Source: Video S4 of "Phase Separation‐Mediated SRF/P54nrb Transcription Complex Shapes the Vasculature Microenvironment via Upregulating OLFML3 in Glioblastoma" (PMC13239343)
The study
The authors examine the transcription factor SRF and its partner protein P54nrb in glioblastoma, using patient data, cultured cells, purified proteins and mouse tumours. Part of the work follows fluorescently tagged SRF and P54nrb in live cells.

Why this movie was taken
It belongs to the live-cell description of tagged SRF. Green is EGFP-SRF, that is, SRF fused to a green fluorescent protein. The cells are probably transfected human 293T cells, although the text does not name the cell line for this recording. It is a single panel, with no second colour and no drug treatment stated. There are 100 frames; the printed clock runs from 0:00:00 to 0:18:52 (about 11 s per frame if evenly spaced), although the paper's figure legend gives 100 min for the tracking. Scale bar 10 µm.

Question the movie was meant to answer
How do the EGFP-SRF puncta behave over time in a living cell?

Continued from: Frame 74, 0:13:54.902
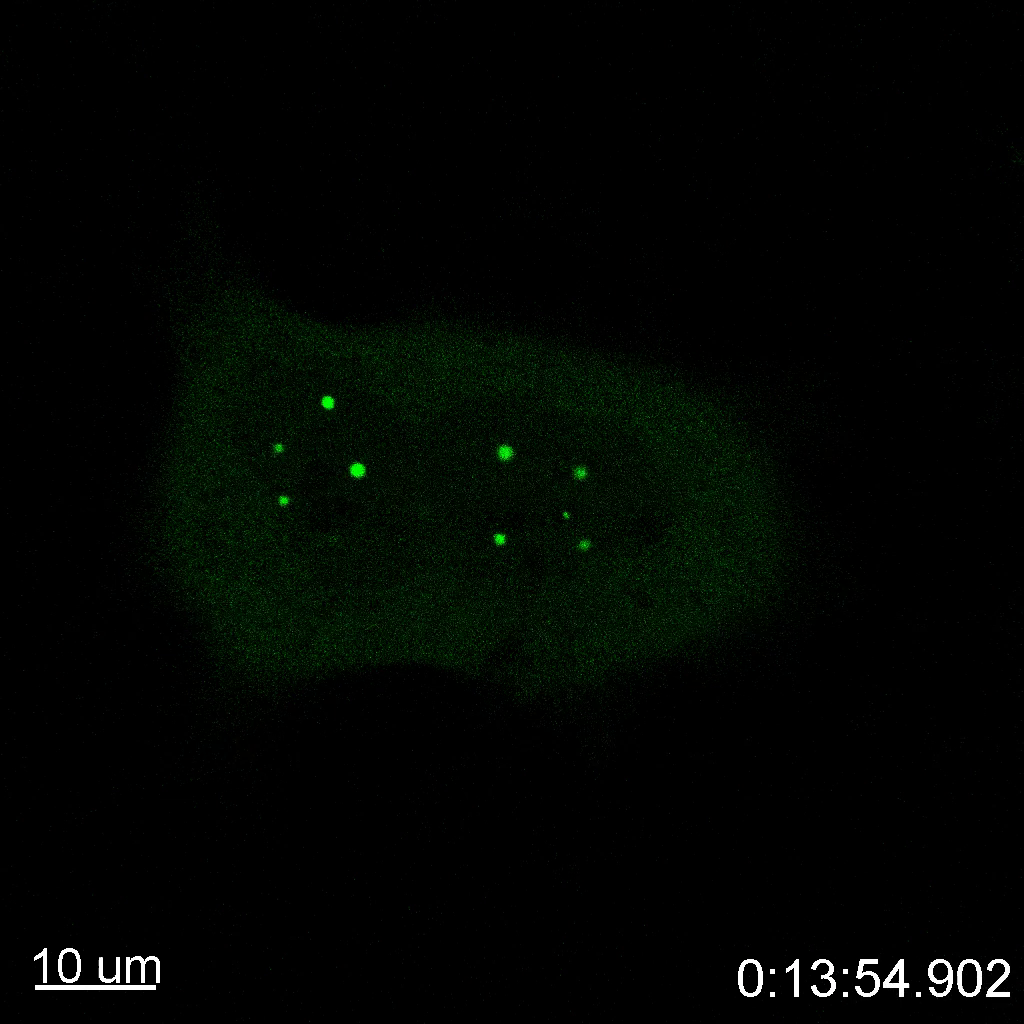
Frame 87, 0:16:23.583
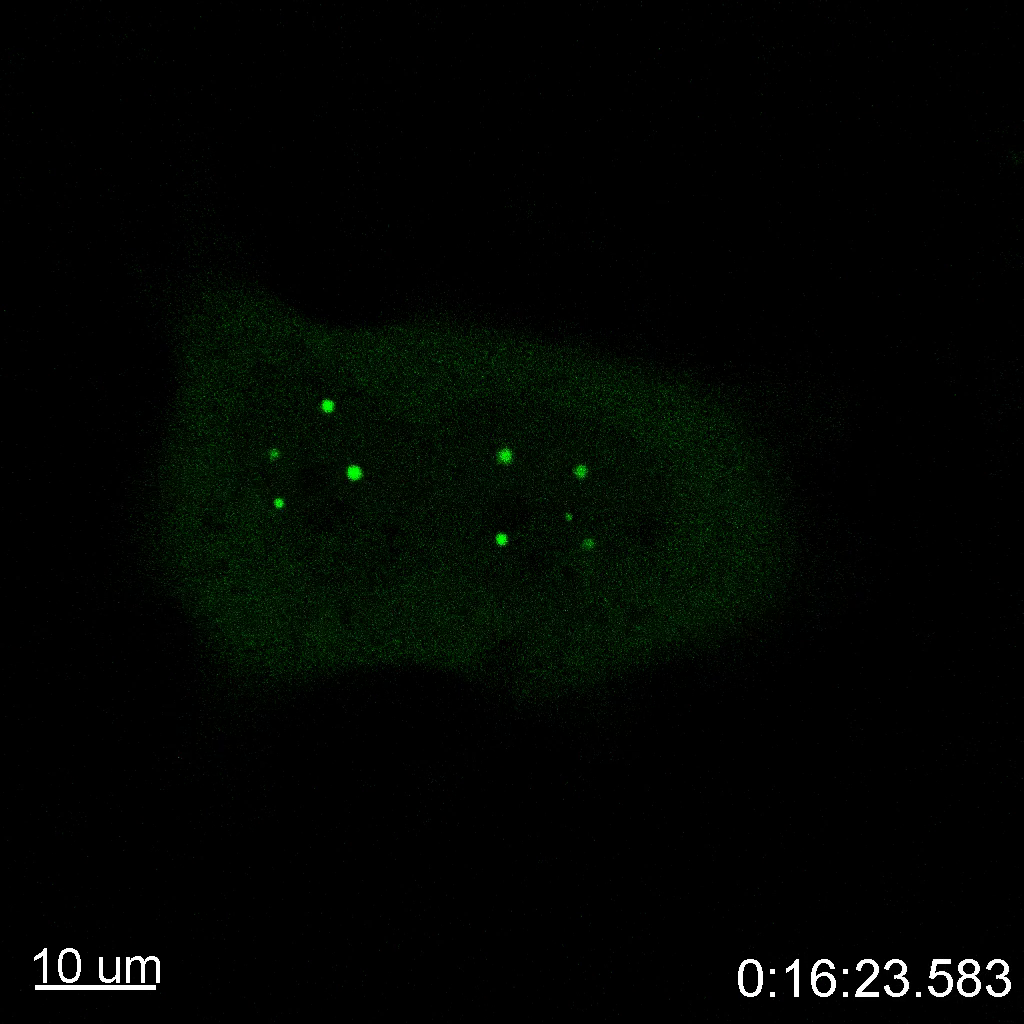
The SRF puncta remain separate for another 149 s, still without fusion or splitting, and one lobe of the presumed nucleus now shifts as a whole. Four puncta in that lobe, including the largest, move 0.35 to 0.6 µm outward in the same direction, and its nucleoli shift the same way. Three puncta in the other lobe move 0.1 to 0.4 µm the opposite way. The two nuclei, or the two halves of one indented nucleus, are therefore being drawn slightly apart, perhaps by the cytoskeleton, and carry their puncta with them. The faint punctum near the nuclear margin moves farthest, about 0.6 µm, and ends about 6 µm from the bright one nearest the cell margin.

The central punctum wanders about 0.5 µm toward its outer neighbour by about 15:38, then comes back to its starting place by 16:24, as expected for a body confined in an elastic chromatin pocket or anchored to DNA.

The brighter member of the close pair almost vanishes by about 15:15, then partly returns at nearly the same site. Its earlier failure to recover therefore gives little support for permanent SRF loss; depth changes remain likelier than dissolution and regrowth. The largest punctum barely changes, so coarsening is still not evident.

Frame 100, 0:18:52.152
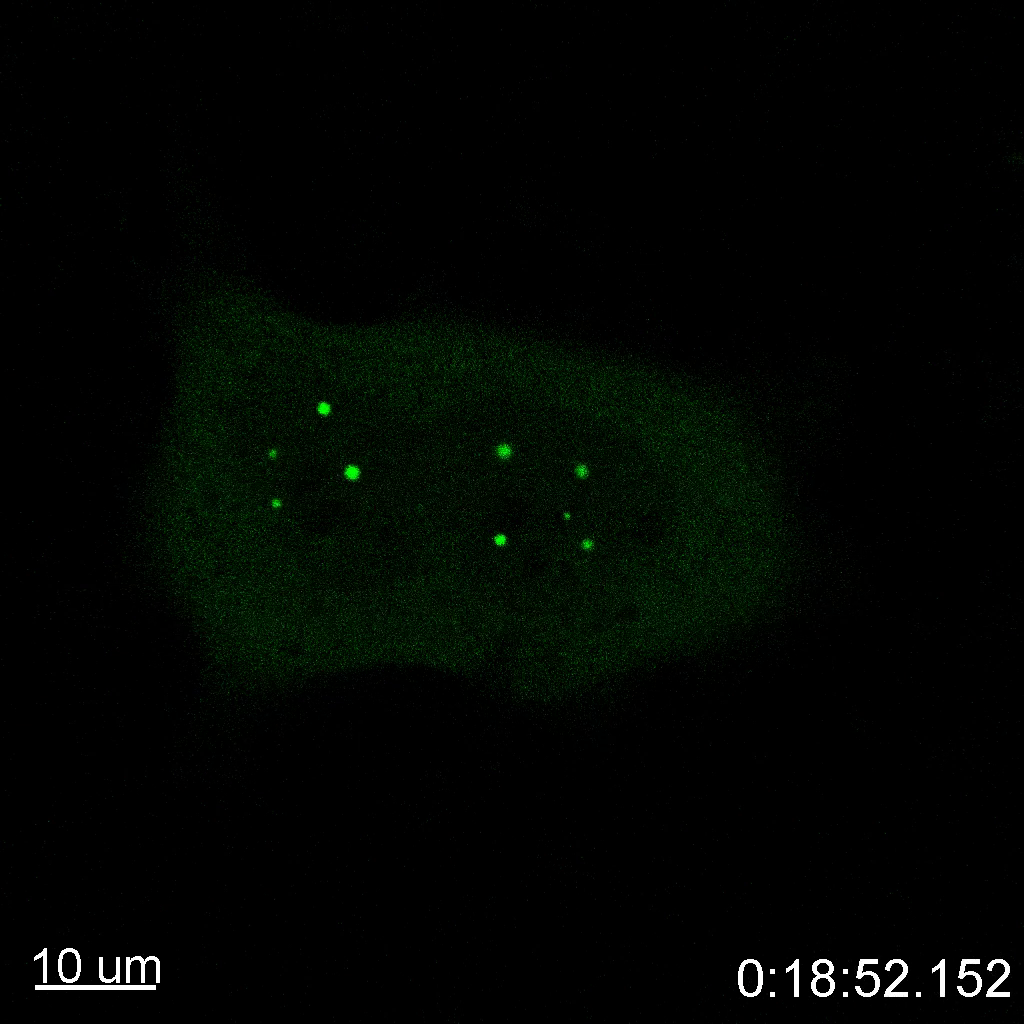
The SRF puncta remain separate to the end, and the close pair strengthens the case that brightness changes reflect depth. Its brighter member recovers further and becomes more compact near its old site, while its tiny neighbour persists. Meanwhile a small punctum near the opposite nuclear margin dims progressively, especially after about 17:30, yet the nearby largest punctum barely changes, so coarsening is again not evident.

The central punctum repeats its excursion, moving about 0.5 µm toward its outer neighbour by 17:32, then returning and ending about 0.4 µm closer to the cell edge. This return fits elastic confinement by chromatin or a tether to DNA. The bright punctum nearest the cell margin moves about 0.4 µm in the direction its lobe was already drifting, and two others there follow by 0.15 to 0.2 µm. The slight separation of the two lobes is therefore kept, not reversed.

Over 19 min, EGFP-SRF forms persistent, round, confined bodies, nine of them clear at the end. Without observed fusion, liquid droplets cannot be told from gels or anchored foci; photobleaching recovery would test SRF exchange.

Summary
SRF is a DNA-binding transcription factor, and many such factors concentrate through weak, multivalent contacts. At 0:00, EGFP-SRF forms about a dozen round puncta in a probable nuclear region, alongside a diffuse pool about 1.5 times brighter in the surrounding cytoplasm. The region has two lobes joined by a broad neck, each with nucleolus-like dark patches: two touching nuclei, or one indented nucleus.

For 19 min the main puncta persist without visible fusion or splitting. Several wander about 0.5 µm within a few minutes, and the central one twice goes out and returns (15:38–16:24 and 17:32–18:52). Chromatin caging or DNA tethering probably explains this.

Slow drift is larger than the individual intervals suggested. By 18:52, three bright puncta in one lobe are displaced about 0.9–1.0 µm in nearly the same direction, and its nucleoli drift that way too. One punctum in the other lobe has moved about 1.4 µm, much of it independently.

Brightness falls and recovers, at times in both lobes together (6:40–8:57), so depth changes are the likeliest cause. The central punctum rises several-fold after about 6:40, while one of the two largest falls to under half. The diffuse pool stays constant within a few per cent, which argues against strong bleaching. Of the three faintest puncta, two persist as dim spots when successive frames are averaged; one beside a nucleolus is lost by about 5:30, by dissolution or by leaving the section.

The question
The movie answers the question partly. EGFP-SRF puncta are long-lived, round and confined: nine can be followed between 0:00 and 18:52, and the close pair stays about 2.5–3 µm apart. Their fluctuating brightness (for example at 4:46, 8:57 and 18:52) is more consistent with movement through the optical section than with repeated assembly and dissolution.

The movie does not show whether they are liquid. No puncta touch, so fusion and relaxation are untested, and round shapes near the resolution limit also fit gels, aggregates or anchored foci. Absence of fusion is not evidence against fluidity: telomere condensates, liquid-like by other tests, almost never meet because chromatin holds them apart (PMC8988007). In a companion recording, a single body in the same fluorescence channel, unlabelled but probably EGFP-SRF, regains about three quarters of its bleached signal, half of it within about 10 s. If it is the same kind of body, the puncta stay in place while their molecules exchange. Possible fusion over the legend's 100 min cannot be judged if the printed clock is correct.

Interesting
1. One lobe moves as a unit. Two of its bright puncta keep their spacing within about 0.2 µm throughout (6.8 µm at both ends), and their distance from the central punctum of the other lobe grows by about 0.8 µm. A third wanders by up to 0.6 µm relative to them before rejoining. Motion of a nuclear lobe or separate nucleus therefore explains most long-range drift; what pulls it is unknown. Three-dimensional imaging with DNA and lamina markers would test this.

2. Bright puncta appear only in the nuclear region, although diffuse EGFP-SRF is brighter outside it. Nuclear DNA, RNA or partners such as P54nrb could promote assembly. Confidence is moderate, because there is no nuclear marker. DNA-binding mutants, P54nrb depletion and endogenous tagging would test this.

3. Small puncta persist beside larger ones, but the tiny member of the close pair loses about 40% of its signal over the movie, and the three faintest also weaken. Slow ripening is possible. Against it, no large punctum visibly gains and two faint ones brighten; but the largest are saturated on the display, so small gains would be hidden. Longer volumetric imaging without saturation and quantification of total punctum intensity would help.

